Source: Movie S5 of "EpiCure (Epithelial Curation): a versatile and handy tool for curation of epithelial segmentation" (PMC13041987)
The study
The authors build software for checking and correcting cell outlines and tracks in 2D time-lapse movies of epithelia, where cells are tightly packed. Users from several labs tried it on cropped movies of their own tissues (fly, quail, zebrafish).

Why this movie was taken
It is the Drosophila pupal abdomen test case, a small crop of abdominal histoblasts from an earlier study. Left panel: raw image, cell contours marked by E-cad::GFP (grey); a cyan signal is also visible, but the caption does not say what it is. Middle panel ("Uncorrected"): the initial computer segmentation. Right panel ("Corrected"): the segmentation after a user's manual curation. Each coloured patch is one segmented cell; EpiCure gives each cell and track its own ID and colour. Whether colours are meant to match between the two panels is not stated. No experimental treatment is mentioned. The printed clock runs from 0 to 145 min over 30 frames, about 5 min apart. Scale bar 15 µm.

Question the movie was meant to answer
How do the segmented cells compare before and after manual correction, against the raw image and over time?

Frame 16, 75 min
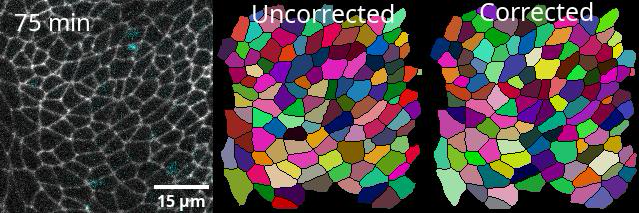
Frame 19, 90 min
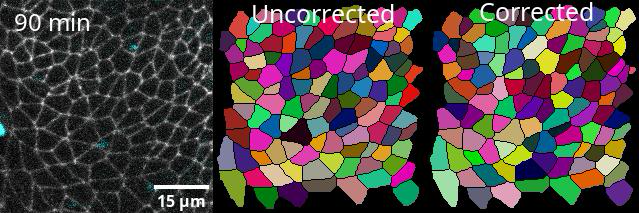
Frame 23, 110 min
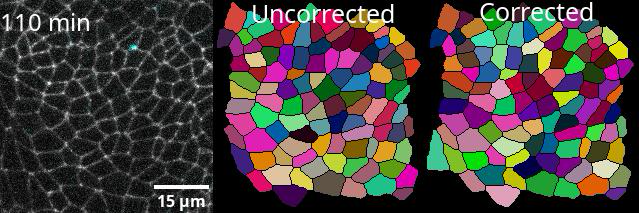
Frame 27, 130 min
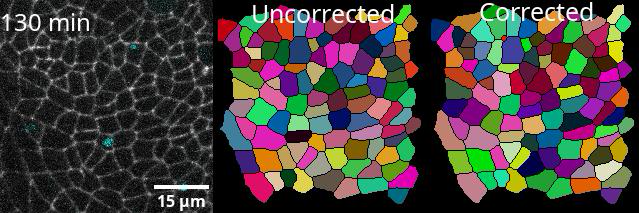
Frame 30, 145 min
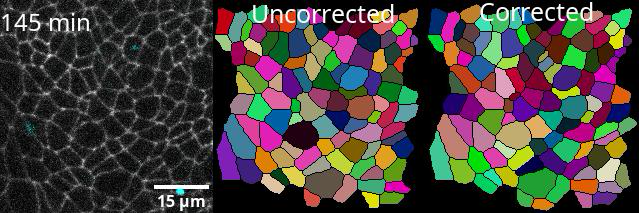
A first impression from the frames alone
A reversible apical doubling may precede mitotic rounding by about 55 min. The cell right of the tiny apex more than doubles its apical area between 60 and 70 min. By position and persistent curated colour, it appears to be the cell that rounds at 125 min and is then replaced by smaller cells. The cell below and left of centre doubles by 90 min, shrinks back, and rounds at 145 min. Both intervals are near 55 min. The notes treat the two swellings separately. Together they suggest an early apical change, perhaps linked to cell-cycle progression or nuclear position, that is distinct from final rounding. Two cells in a small crop could coincide by chance, and the first cell's identity is read from contact sheets.

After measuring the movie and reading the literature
Early swelling does not mark cells about to divide
Two fly skin cells do swell at the surface, shrink back and round up roughly 45-55 minutes later, but only these 2 of 10 testable rounding cells did so, about 1 would be expected by chance, and hundreds of dividing cells in another fly tissue show no average early peak.

The idea that histoblasts double their apical area and shrink back about 55 minutes before mitosis fails the test it needs. Only 2 of 10 testable rounding cells, the two already nominated, swell reversibly at least 1.4-fold with a 40-60 minute lead. Randomly aligned non-rounding cells do so 11.7% of the time, so about one was expected (p=0.33; 0.13 at 1.5-fold).

The observation itself is real. The yellow cell goes from 117 px at 45 min to 438 at 80, back to 247 at 110, and rounds at 748 px at 125 min; it keeps one identity, and the uncorrected panel agrees. The dark cell goes 216, 469, 222, 731 px at 60, 90, 110 and 145 min. Raw outlines match. Leads are 35-55 and 50-55 minutes. The dark cell rounds in the last frame, so its division is not seen.

Non-rounding cells also swell: 6 of 64 rise and fall at least 1.6-fold without a qualifying rounding in the remaining 65 minutes or more; at that threshold none of the 10 rounding cells passes in the same panel. These non-rounding swellings are smaller in absolute area.

Some measurements lean the other way. The pooled mean of 11 rounding cells is above chance from -60 to about -25 min, though it includes the nominated cells. Without them, no significant peak over the later baseline remains (p=0.26), but area is still raised over the earlier baseline (1.17, p=0.002), as general pre-division enlargement would give. Yellow passes a strict window test that only 0.3% of non-rounding windows pass. In notum, individual bumps are commoner in dividing than control tracks (3.3 v 0.8% in colour, 1.0 v 0.6% in raw).

The notum average shows no early peak: 388 (colour) and 285 (raw) automatically found rounding cells, tracked back 163 min, stay within roughly 1.3-1.4 or 1.2-1.3 until they round to about 2.2. The rounding is plainly detected, so the measurement works.

The source paper's Figure Sup 4B appears to show a pre-division bump near -115 min and a dip near -65. A ten-knot spline through a featureless trend with a final spike makes nearly the same extrema, and the unsmoothed notum data have neither. The bump is probably smoothing, an inference because no smoother is stated in the passages found. The abdomen movie is used only for benchmarking.

Irregular apical oscillation is known in pupal leg (PMC12365688). I read these as two large fluctuations in cells that later rounded. Their cause, and any link to nuclear position or cell-cycle phase, is untested.

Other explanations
1. Cell-cycle-linked apical expansion in all or most dividing cells. For: two clean cells; pooled mean above null. Against: 8 of 10 rounding cells lack it in the matched window; p=0.13-0.33; notum flat. About 3% as a rule; about 8% as a variable, abdomen-only association.
2. Larger or growing cells are likelier to divide, with no distinct peak. For: rounding cells exceed their own earlier baseline, notum dividing cells stay larger than controls (1.3-1.4 v 1.1). Against: nothing measured; compatible with the main explanation. Cause and direction untested.
3. Tracking or segmentation error. Against: same courses in both panels, outlines visible in raw crops. Under 3%.
4. Aborted rounding or nuclear movement. For: yellow is fairly round at 65-70 min (eccentricity 0.3-0.4). Against: far smaller than at true rounding, lasts about 30 min. Untested, no identified nuclear or mitotic marker. Under 5%.
5. Passive filling as neighbours shrink. Untested; could be how fluctuation arises.

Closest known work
Nearest opened: PMC12365688 (read whole): irregular, bidirectional apical-area oscillations in pupal fly leg epithelium with E-cad::GFP. Same: reversible, unpredictable fluctuation. Differs: no divisions there, mostly small changes, another tissue. What is left as new is only two larger examples in histoblasts that later rounded.
PMC13041987 (source, passages and figures): division-aligned area in notum; different tissue, bump probably a smoothing effect.
PMC8967408 (passages): same tissue and marker, relates cell-cycle time to initial apical area; no reversible pre-mitotic swelling in passages read.
PMC5769646 (passages): notum sensory precursor shape before mitosis; no early peak in passages read.
PMC7342018 (passages): nuclear position and mitosis in wing disc; no early area peak in passages read.
PMC7617330, PMC10570144: search abstracts only.
Phan et al. 2024, the movie's origin, was not found and not read; it could already hold this.

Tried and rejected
- First watershed over-split dark cells; colour tracking used instead. Leaky or duplicate tracks removed.
- 11 rounding cells found; 'green30' was too sparsely tracked and dropped, leaving 10 for checks. 'crimson' is near the edge.
- Fold-score comparison (p=0.58, 0.72) searched all lead times and its non-rounding group may include cells that divide after the movie; replaced as main test by the lead-matched a check.
- An earlier draft set 6/64 non-rounding swellers (>=1.6x) against rounding cells judged by other criteria; a check now applies one criterion to both.
- First notum run returned nothing; cropped version worked, extended to -163 min. Its divisions are not hand-checked and long tracks are a survivor sample.
- Sup 4B as support for the idea: rejected after checks.
- Not run: FUCCI, nuclear marker, z-stacks, a second abdomen movie; none available.

